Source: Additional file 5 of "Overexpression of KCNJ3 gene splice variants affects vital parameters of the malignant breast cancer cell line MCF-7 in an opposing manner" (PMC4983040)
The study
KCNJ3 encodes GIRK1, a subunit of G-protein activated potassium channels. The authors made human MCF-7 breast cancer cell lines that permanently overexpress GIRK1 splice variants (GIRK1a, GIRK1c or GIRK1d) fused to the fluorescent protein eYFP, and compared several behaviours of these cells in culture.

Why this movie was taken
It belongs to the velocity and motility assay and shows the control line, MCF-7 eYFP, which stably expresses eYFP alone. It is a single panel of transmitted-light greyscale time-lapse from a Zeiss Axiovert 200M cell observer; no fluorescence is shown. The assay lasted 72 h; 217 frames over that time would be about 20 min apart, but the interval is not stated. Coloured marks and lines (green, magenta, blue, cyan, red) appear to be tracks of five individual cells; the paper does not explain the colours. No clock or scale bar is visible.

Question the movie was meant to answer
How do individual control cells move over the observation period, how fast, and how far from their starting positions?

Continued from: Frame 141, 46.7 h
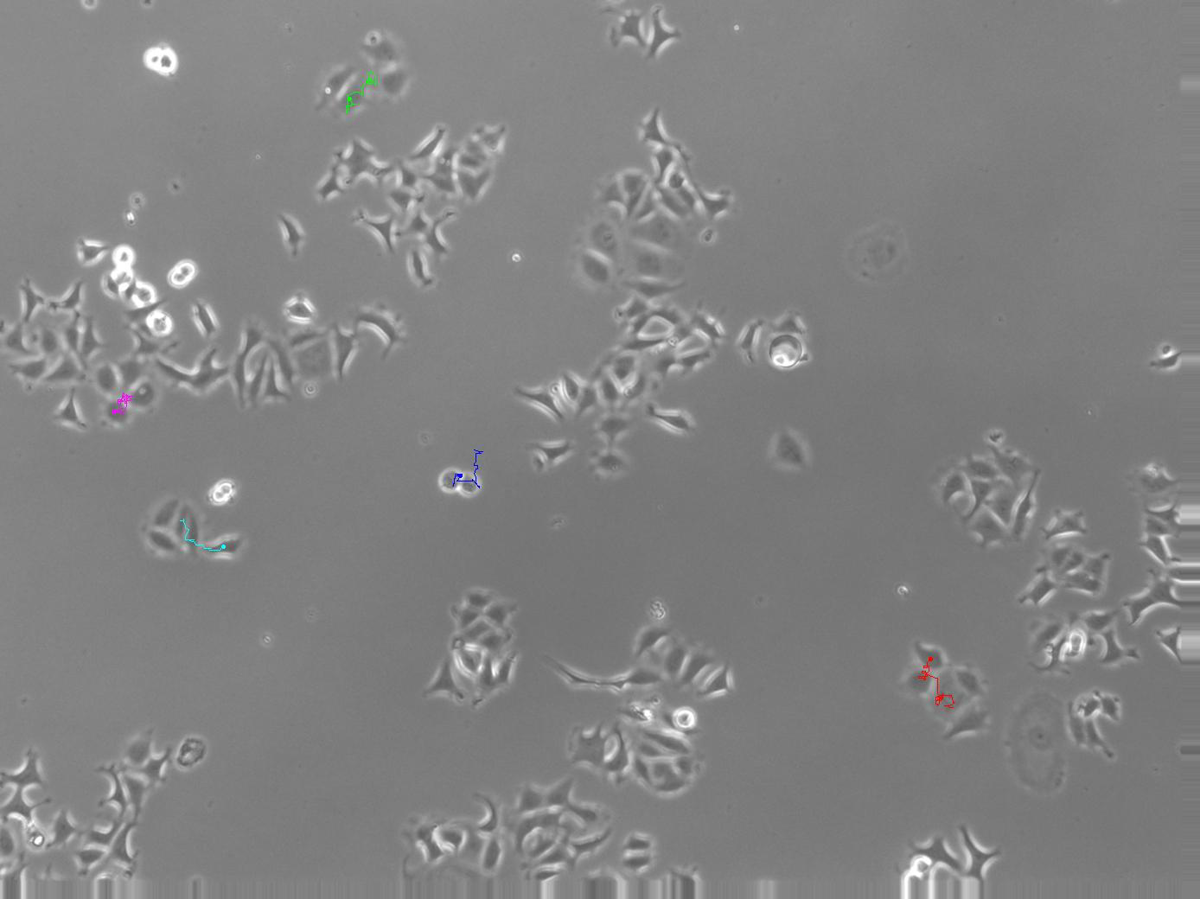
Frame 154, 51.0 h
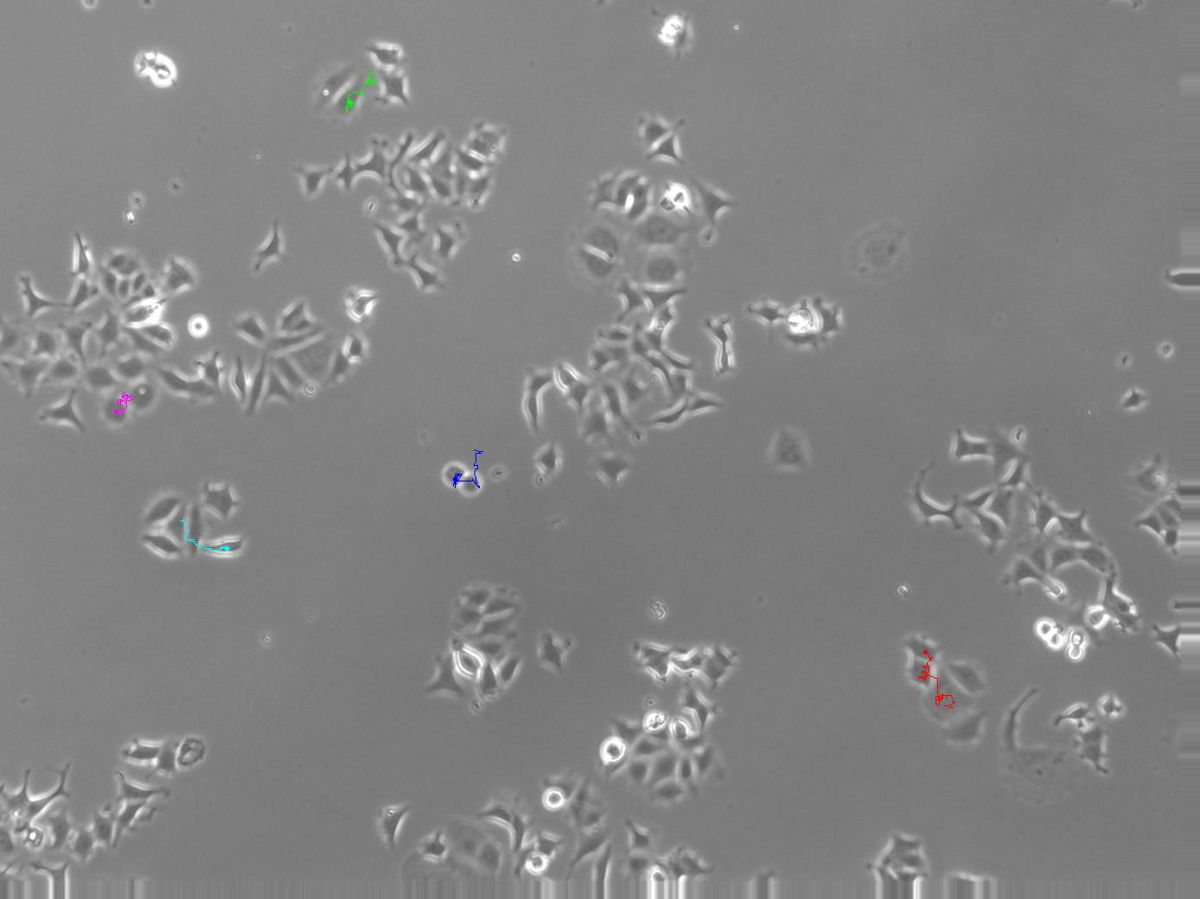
The culture passes through its mitotic burst, and the respreading daughters rebuild island edges. On the uppermost left island, the rounded cells flatten into packed neighbours by 51.0 h, so mitosis now looks likelier than adhesion loss. Beside the cyan track, the cleaved doublet closes into one rounded outline by 47.3 h and spreads as what looks like a single broad cell by 51.0 h: its daughters are either tightly pressed together or the furrow has reversed. On the island above the red track, a member rounds at 48.0 h and appears paired at 48.7 h, while its neighbours draw out into open arcs that join the groups below, probably because traction acts on loosened junctions.

The giant flat cell beside the red track collapses for a second time, then recovers. It is a disc with a visible nucleus at 47.7 h; at 48.0 h the margin facing its neighbours indents, and by 48.7 h the whole body has swept back into a thick crescent. From 49.7 h one end of the crescent broadens and flattens again around the nucleus, so this is the cell's own retraction and re-adhesion, probably tension beating adhesions along one edge.

Near the central islands, a large sphere enclosing a refractile body collapses by 48.0 h, probably a draining vacuole or a cell-in-cell structure. The blue doublet stays round, and the other tracked cells scarcely travel.

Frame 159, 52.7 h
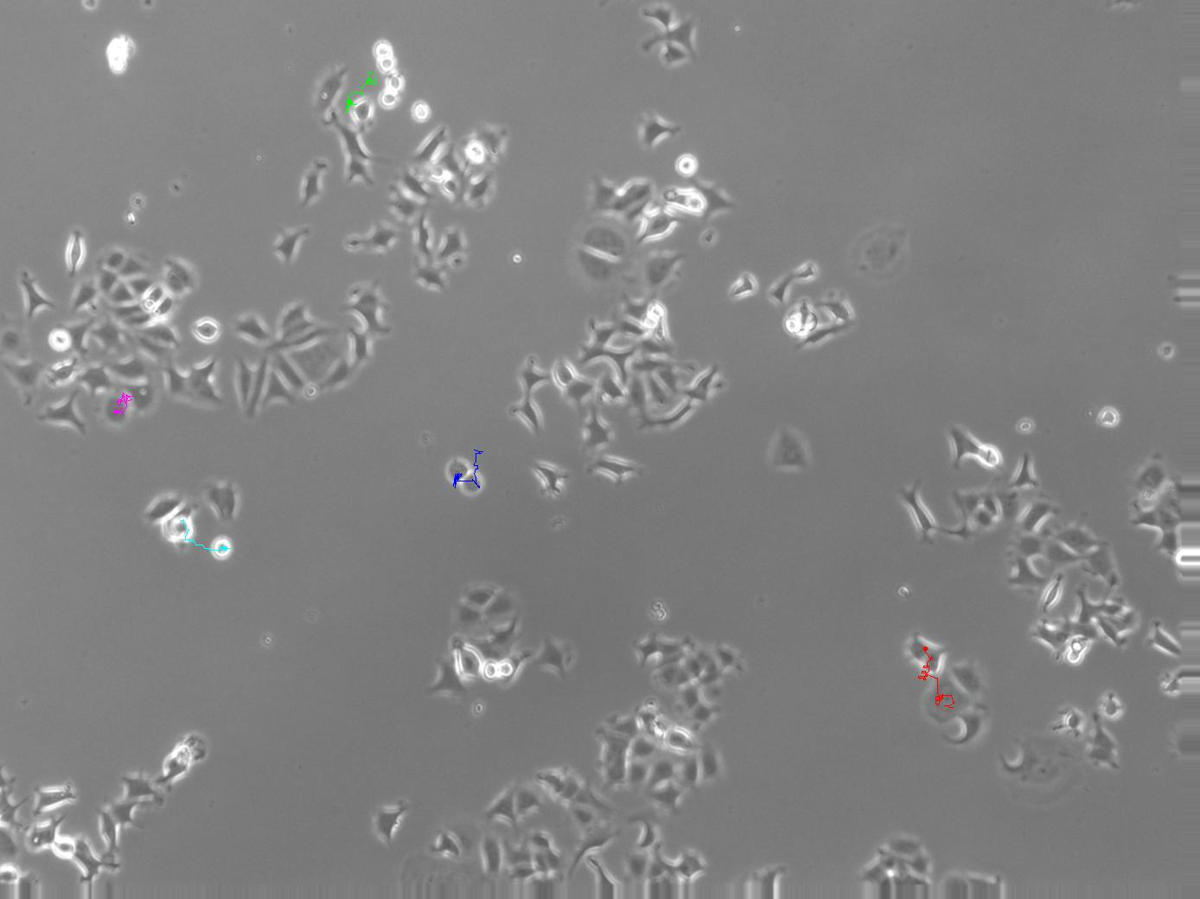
The culture's mitotic wave now reaches several tracked groups, while earlier mitotic cells re-attach and close up islands. Beside the green track, one neighbour rounds by 51.7 h and a second by 52.0 h; by 52.7 h they form a chain of four refractile bodies, two completed cleavages, as the tracked cell itself rounds. The two neighbours are sisters born at 29.3 h, so both have cycled in about 23 h. Human cancer cell lineages in other work also share cycle lengths among relatives [PMC7018508], which supports an inherited rhythm here. At the red track, cells brighten from 51.3 h and are compact by 52.3 h before thinning again, probably another division there.

In the cyan group, a neighbour rounds by 51.3 h and the tracked cell follows at 52.3 h, retracting its spindle almost in place, probably entering mitosis. Below the central field and in the right-hand island, round cells instead flatten into packed neighbours.

Cells also move between groups: a dumbbell-shaped pair snaps apart by 51.3 h, one partner apparently joining the central island while the other heads away from it. The blue doublet remains round and the magenta cluster static.

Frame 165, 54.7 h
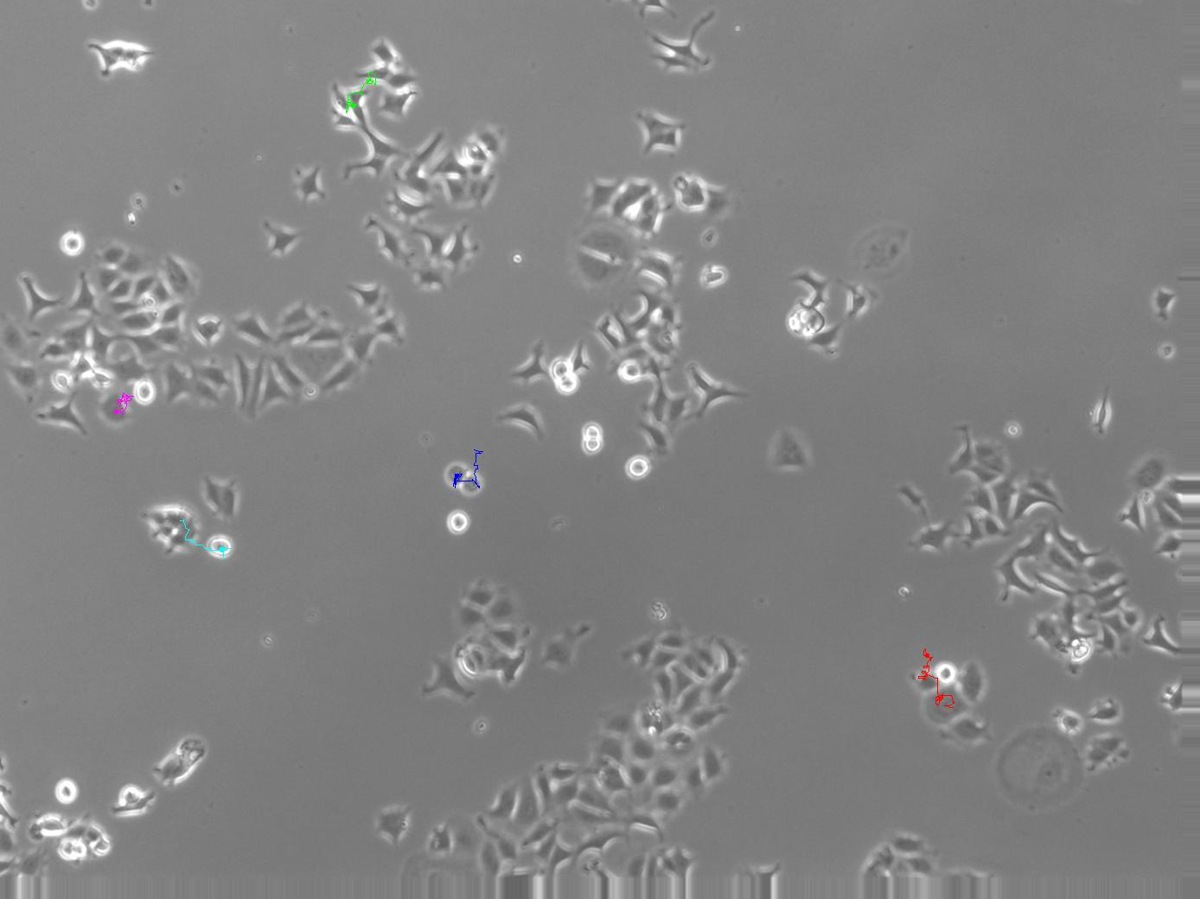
The culture runs through division quickly, from round to cleaved to respread in about two hours, and two tracked cells now take part. The green-tracked cell is round at 53.0-53.3 h and pinched in two by 53.7 h, when its sister rounds beside it; the sister looks pinched by 54.0 h, and all flatten by 54.7 h. The earlier four-body chain spreads too, so the green family divides within about two hours. The cyan-tracked cell cleaves at 53.0 h, its first division in the movie, but the two halves close back into one rounded outline by 53.7 h: either the daughters press tightly together or the furrow has reversed.

Above the central island, another cell rounds by 53.0 h, cleaves by 53.7 h and flattens, as fresh adhesions form. The central island meanwhile sheds cells: a spindle leaves its lower edge by 53.7 h, rounds by 54.0 h and is a doublet by 54.7 h.

An untracked cell near the blue doublet draws in its arms by 53.3 h and shifts about two cell lengths past the doublet, compact and refractile, before it is fully round at 54.7 h. With so little spreading, loose attachment and drift explain this better than crawling. The cyan neighbour becomes a clustered, partly spread group. A cell beside the red track rounds abruptly at 54.7 h. The giant flat cell evens into a disc, probably by uniform lamellar spreading.

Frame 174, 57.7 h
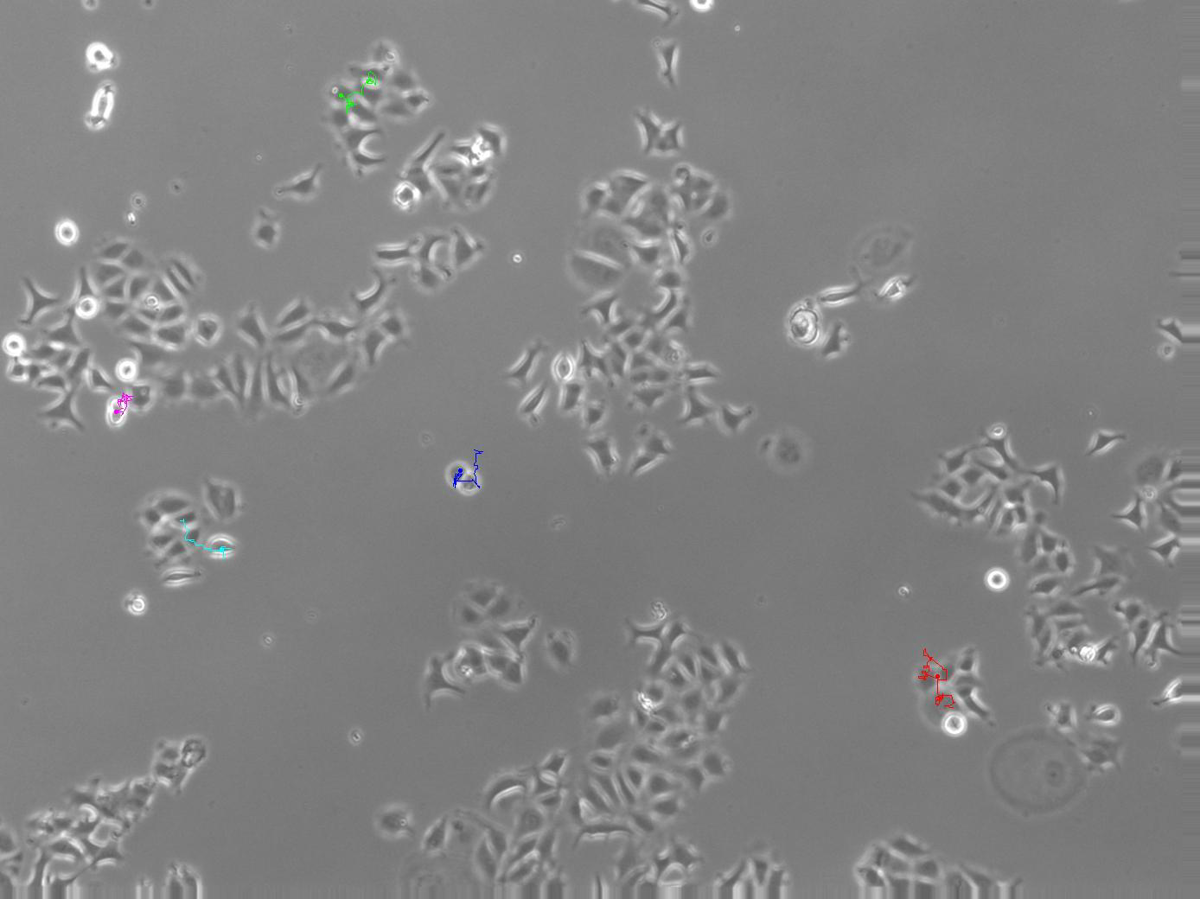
Division now combines with weak mitotic adhesion to relocate cells: the round cell beside the blue doublet lies halfway to the cyan island by 55.0 h and cleaves beside that island at 55.3 h, a move of several cell lengths in 40 min, so it drifted in the medium, too fast to have crawled. Its daughters re-attach, stretch into a spindle by 56.7 h and part by 57.3 h; one lies flat along the island, while the other draws in and rounds. Displacement in this culture can therefore come from passive transfer.

The mitotic wave otherwise feeds islands. Rounded cells below the central island and in the lower-left group respread into packed neighbours, and the green group stays compact. Beside the magenta track, a round cell cleaves by 55.7 h and closes into one flattening outline. The tracked cell itself rounds at 57.0 h and is pinched in two at 57.3 h, about 24 h after its previous cleavage, then takes a single long outline by 57.7 h. In the upper-left corner, a spread pair separates and rounds.

The cyan-tracked cell keeps one refractile outline more than four hours after cleaving, widening only into a lens shape; its daughters are slow to re-adhere, or cytokinesis failed. The blue-tracked doublet still does not spread.

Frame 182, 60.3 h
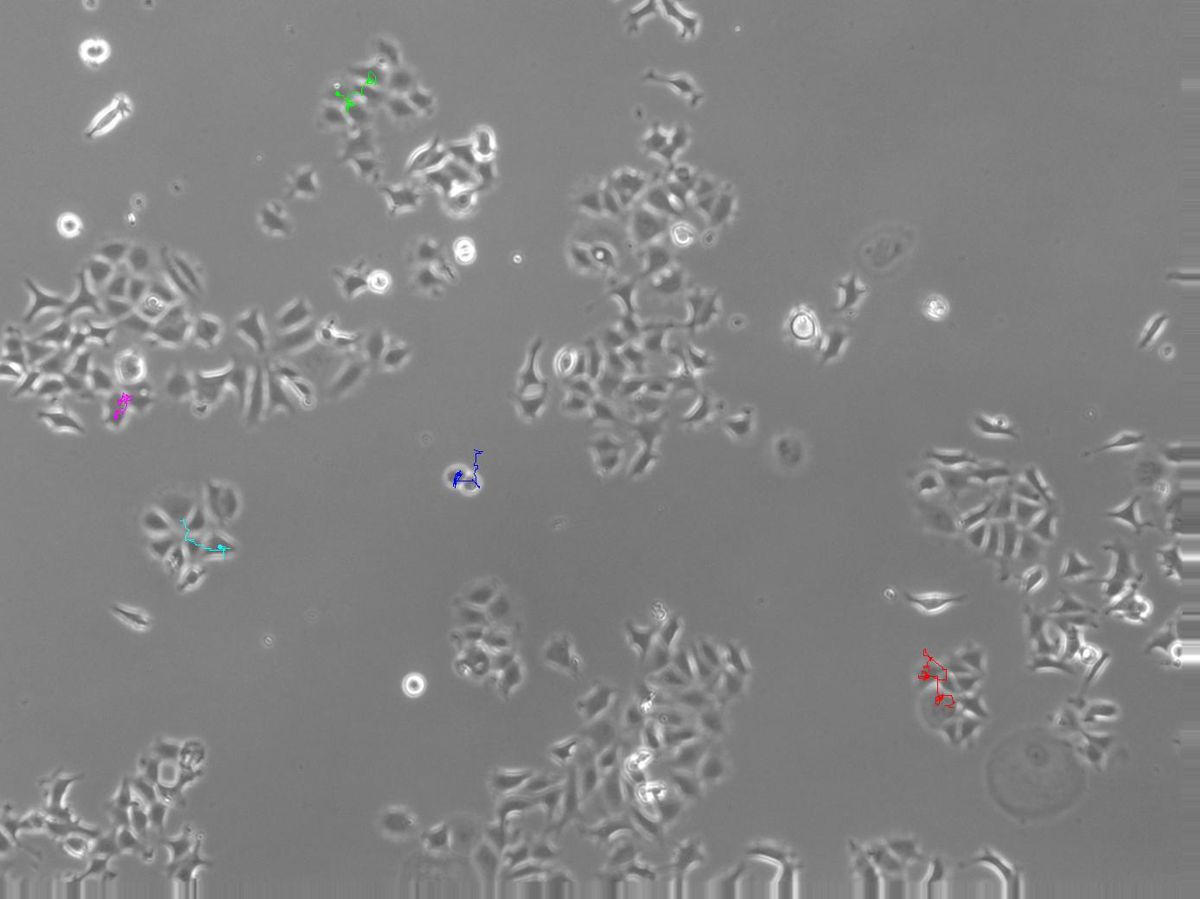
The culture's mitotic wave resolves mainly into respreading, while fresh divisions continue, and mitotic loosening again moves cells. A round, untracked cell between the red group and the right-hand island shifts more than one cell width between 57.7 and 59.0 h and cleaves on the way, at 58.3 h. Its daughters then flatten as one two-armed spindle within about 20 min of 59.0 h. The shift while round is probably passive; the fast spreading suggests that integrin adhesions re-form and actin drives both ends outward.

The cyan-tracked body finally flattens by about 59.0 h, still as one outline. Its daughters are not resolved, so tight apposition or a reversed furrow both remain possible. The magenta-tracked body also respreads, and the round cell beside the red track cleaves by 58.3 h and joins its island.

A broad cell high in the central island rounds by 58.7 h, cleaves by 59.3 h and flattens by 60.3 h. In the lower central island, two round cells become paired bodies by 60.3 h. A cell from the cluster below the blue track stretches outward, separates and rounds by 60.3 h. The blue doublet remains unspread.

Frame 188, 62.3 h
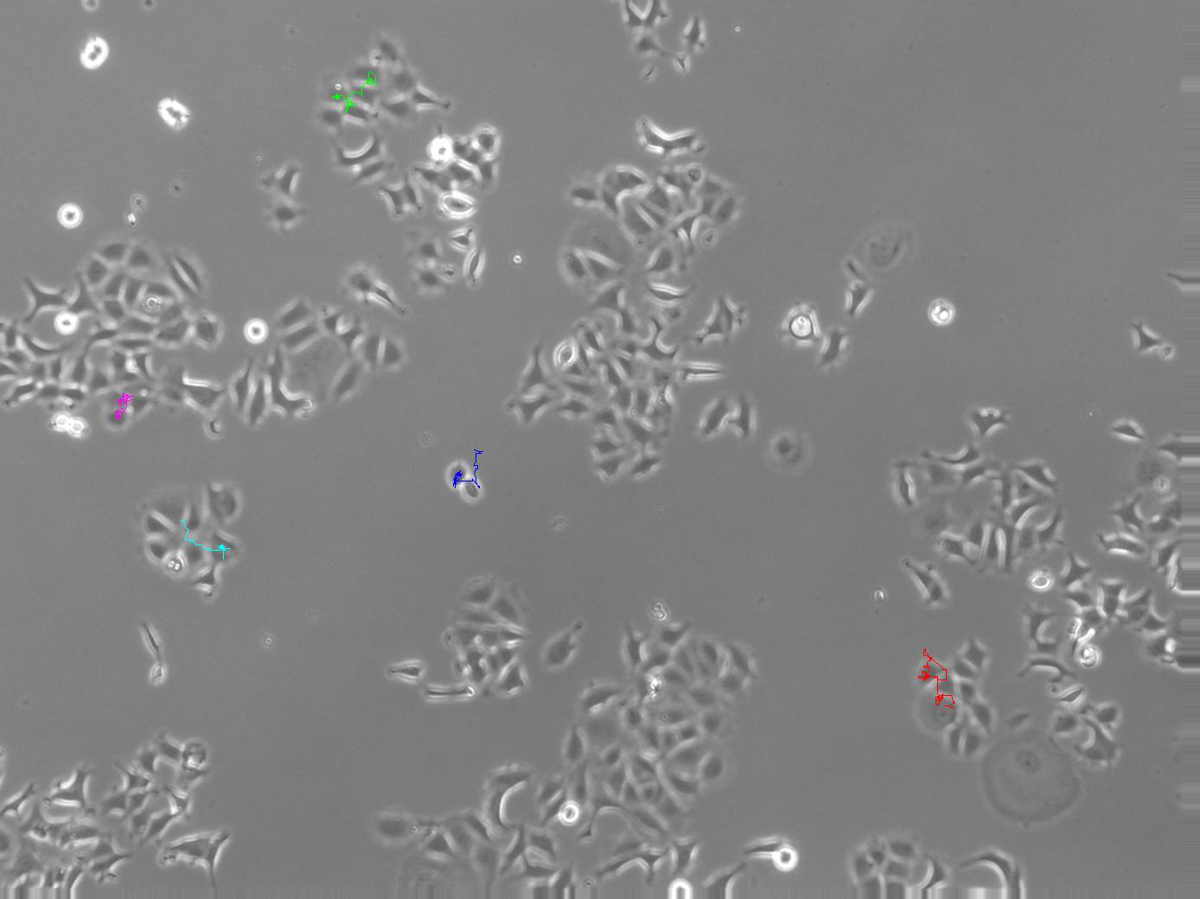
The culture keeps dividing quickly, and whether daughters rejoin an island or drift depends on how soon they re-adhere. The isolated round cell southwest of the blue track elongates by 61.0 h and cleaves by 61.3 h; its daughters are flat by 62.0 h, drawing out into two spindles near the adjacent island. Below the magenta track, a spindle rounds by 61.0 h, holds for about an hour, probably while its chromosomes align, and is a doublet by 62.3 h. Two more cells of that island round at 62.3 h.

In the upper-left corner, a refractile spindle contracts and detaches by 61.7 h, then shifts more than a cell width within 40 min while compact. This is probably passive drift, with mitotic detachment or death both possible.

Above the red track, a lone spindle shortens into a triangle by 61.3 h, then re-extends along a new axis, consistent with repolarization. The right-hand island opens gaps as its members stretch apart. The tracked cells stay put, and the blue doublet remains unspread.

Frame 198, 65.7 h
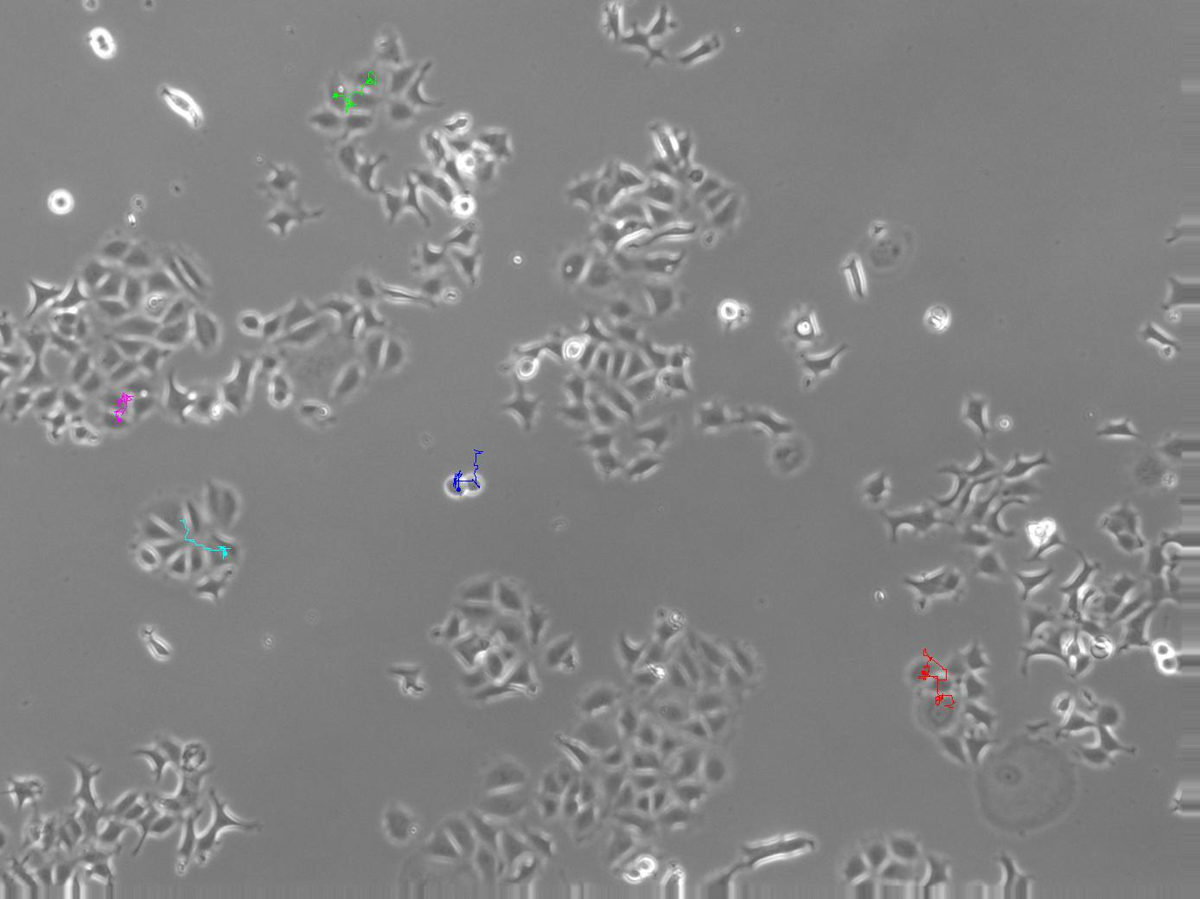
The culture is still dividing while its right-hand island pulls apart, so new cells come from mitosis while traction strains their junctions. Above the red track, island cells stretch into an open loop by 64.7 h; its upper strand thins by 65.0 h and is gone by 65.7 h, leaving separate star-shaped cells, probably because actomyosin pull exceeded cadherin adhesion. At that island's edge a cell rounds by 64.7 h and is a doublet by 65.0 h. A neighbour, round at 63.3 h, is already flattening into a small group by 64.7 h.

Elsewhere, daughters re-adhere: the doublet below the magenta track flattens into its island, and the round cell at the lower edge becomes two parallel spindles by 64.0 h. A spread cell beside the central island rounds by 65.0 h.

One refractile upper-left cell repeatedly lengthens and contracts, so it is probably alive but poorly anchored. The blue doublet turns without spreading, about 34 h after separating, and the other tracked cells barely move.

